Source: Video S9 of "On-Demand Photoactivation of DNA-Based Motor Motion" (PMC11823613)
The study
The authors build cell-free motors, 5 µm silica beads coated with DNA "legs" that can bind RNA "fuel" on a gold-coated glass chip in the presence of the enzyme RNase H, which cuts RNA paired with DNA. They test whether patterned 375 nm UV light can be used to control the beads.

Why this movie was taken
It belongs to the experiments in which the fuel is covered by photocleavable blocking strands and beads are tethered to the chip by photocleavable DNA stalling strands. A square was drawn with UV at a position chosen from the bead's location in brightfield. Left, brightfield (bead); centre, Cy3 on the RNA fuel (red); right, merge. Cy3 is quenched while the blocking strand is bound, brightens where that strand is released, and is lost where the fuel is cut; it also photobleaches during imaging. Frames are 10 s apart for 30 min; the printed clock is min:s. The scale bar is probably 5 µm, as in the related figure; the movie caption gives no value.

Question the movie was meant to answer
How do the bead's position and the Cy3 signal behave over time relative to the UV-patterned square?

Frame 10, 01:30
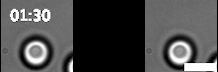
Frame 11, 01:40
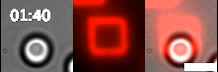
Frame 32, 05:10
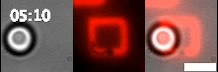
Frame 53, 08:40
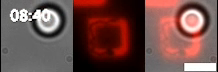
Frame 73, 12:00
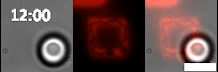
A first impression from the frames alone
The burned trail is scalloped and may record a repeated side-to-side search within the border. Seen: the Cy3-depleted line is narrower than the border and weaves, leaving beaded remnants on the first side climbed and two thin uncut rails on later sides. Inference: if the weave has a preferred wavelength, the bead may be veering until its contact patch meets an edge and then turning back, so steering would be a series of edge encounters. Random steering noise confined by the border could look similar.

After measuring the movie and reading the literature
DNA-motor bead weaves inside its light-drawn track
A bead driven by cutting RNA fuel leaves a burned trail that wanders left and right inside the wider light-drawn border; beads on open fuel wander about as much, and a regular rhythm was seen on one lap of this one bead but not in the single circle of the same width.

Tests that came out against a search come first. In the one circle of the same border width the rhythm is absent (0 of 1 bead); turn-backs are not significantly nearer the edges (p = 0.25); and beads on open fuel turn back about as often. Faster imaging on strips of several widths, which the claim needs, does not exist here.

The motor is a 5 µm bead that rolls by binding RNA fuel that is cut behind it. Here it starts on the bottom of a UV-drawn square, climbs the left side, crosses the top and descends the right. The first reader saw a burned line narrower than the border, weaving and leaving uncut islands. That is correct on 3 of 3 sides. The border is 1.30 µm wide, the burn about 0.65 µm, and the tracked path lies on the burn better than its mirrored or reversed copies, though only slightly better than a straight line on two sides. Tracking error is about 0.02 µm, the weave 0.16-0.27 µm.

Do the edges cause it? Not shown. Three beads on narrower lines swing less (0.10-0.12 µm), and outward moves reverse more often far from the centre (8/10 against 4/12). But the square's swing lies within the range of 28 directed windows on open fuel (median 0.25 µm), and any bounded wander would reverse more often when far out.

One rhythm stands out. Over frames 26-67 turns two frames apart are anticorrelated (-0.59), on each side, with a peak at 4.1 frames and p = 0.002 by shuffling. As strong a peak occurs in 1 of 199 overlapping open-fuel windows, and rarely in simulated walkers between walls. A fixed spot moves far too little for jitter to explain it. Yet this is about ten cycles of one bead at four points per cycle, found after looking; no single side is significant, it fades in the second half, and the bead's second pass lacks it. Cause is untested, and I claim it for this lap only.

The paper prints the same trail and zigzag path in Fig 5f, more examples in Fig S8, and explains stray motion by a ~1 µm pattern wider than a ~300 nm footprint (Fig S7). The nearest other paper opened, the Lawnmower, guides beads in walled channels. Searches gave no periodic weave.

Verdict: a real weave, already shown by the authors, and mostly ordinary wandering on a track wider than the footprint. The rhythm is a weak lead.

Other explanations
1. Edge-to-edge search with a preferred wavelength (8%). For: lag 2 -0.59, same sign on 3 of 3 sides, p = 0.002, 1 of 199 open-fuel windows as strong; 8/10 against 4/12 outward reversals. Against: 0 of 1 circle at the same width (lag 2 -0.09; best peak 6.1 frames, p = 0.095); second pass p = 0.72; turn-back location p = 0.25; about ten cycles of one bead, chosen after looking. Open-fuel windows overlap and turn more (median SD 84 against 44 degrees); only 5 are near-matched, so that comparison is weak.
2. Avoidance of its own burned trail adding to the zigzag (about 5%). Not modelled; untested.
3. Bead wobble or patchy leg coat (about 2%). Against: one cycle is about 1.6 µm of path, a tenth of the circumference; absent before the first corner (15 frames only) and on the second pass.
4. Stage jitter or tracking error (under 1%). Against: a fixed spot varies by only 0.09-0.11 px against steps of about 2.5 px; burn follows the same path. Limits: the spot covers frames 39-90 only and its y steps have lag-2 -0.26, far too small in size to matter.
5. Bleaching or blocker re-annealing drawing the line. Both should be smooth, whereas the dark line follows the bead (inference).

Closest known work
Nearest opened: PMC11823613 (source; passages and figures): same bead, weaving trail and trajectory printed, width-against-footprint argument stated. Left as new: only the turn-angle statistics, which rest on one lap. PMC10891099 (Lawnmower burnt-bridge motor; opened in passages): beads guided along 2.2 µm channels; same idea of track guidance, but channel walls hold the bead and no lateral weave is described in the passages returned. Not opened, abstract openings only: PMC9228586 (burnt-bridge polyvalent hub model) and PMC10214370 (influenza particles on receptor gradients). Five searches returned no report of a periodic weave; this search is limited to open papers' titles and abstracts.

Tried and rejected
- Lateral-position autocorrelation per side: lag 2 -0.58 (left), 0.01 (top), -0.22 (right); only 12-15 points and inconsistent.
- Turn-back position: p = 0.25.
- Circle as replicate: no 4-frame rhythm; high-passed radius only weakly negative at lags 3-4 (-0.23, -0.25).
- Line bead 5: peak 2.7 frames, p = 0.003, near the 2-frame sampling limit; the other two line beads p = 0.39 and 0.84. Not counted.
- Hard-wall walker simulation: 150 runs per setting, no self-avoidance; its mismatch does not prove a search.
- Fiducial: second spot failed to run.
- Not run: model with self-avoidance; faster sampling (no such movie); squares in Fig S8 (still image only).

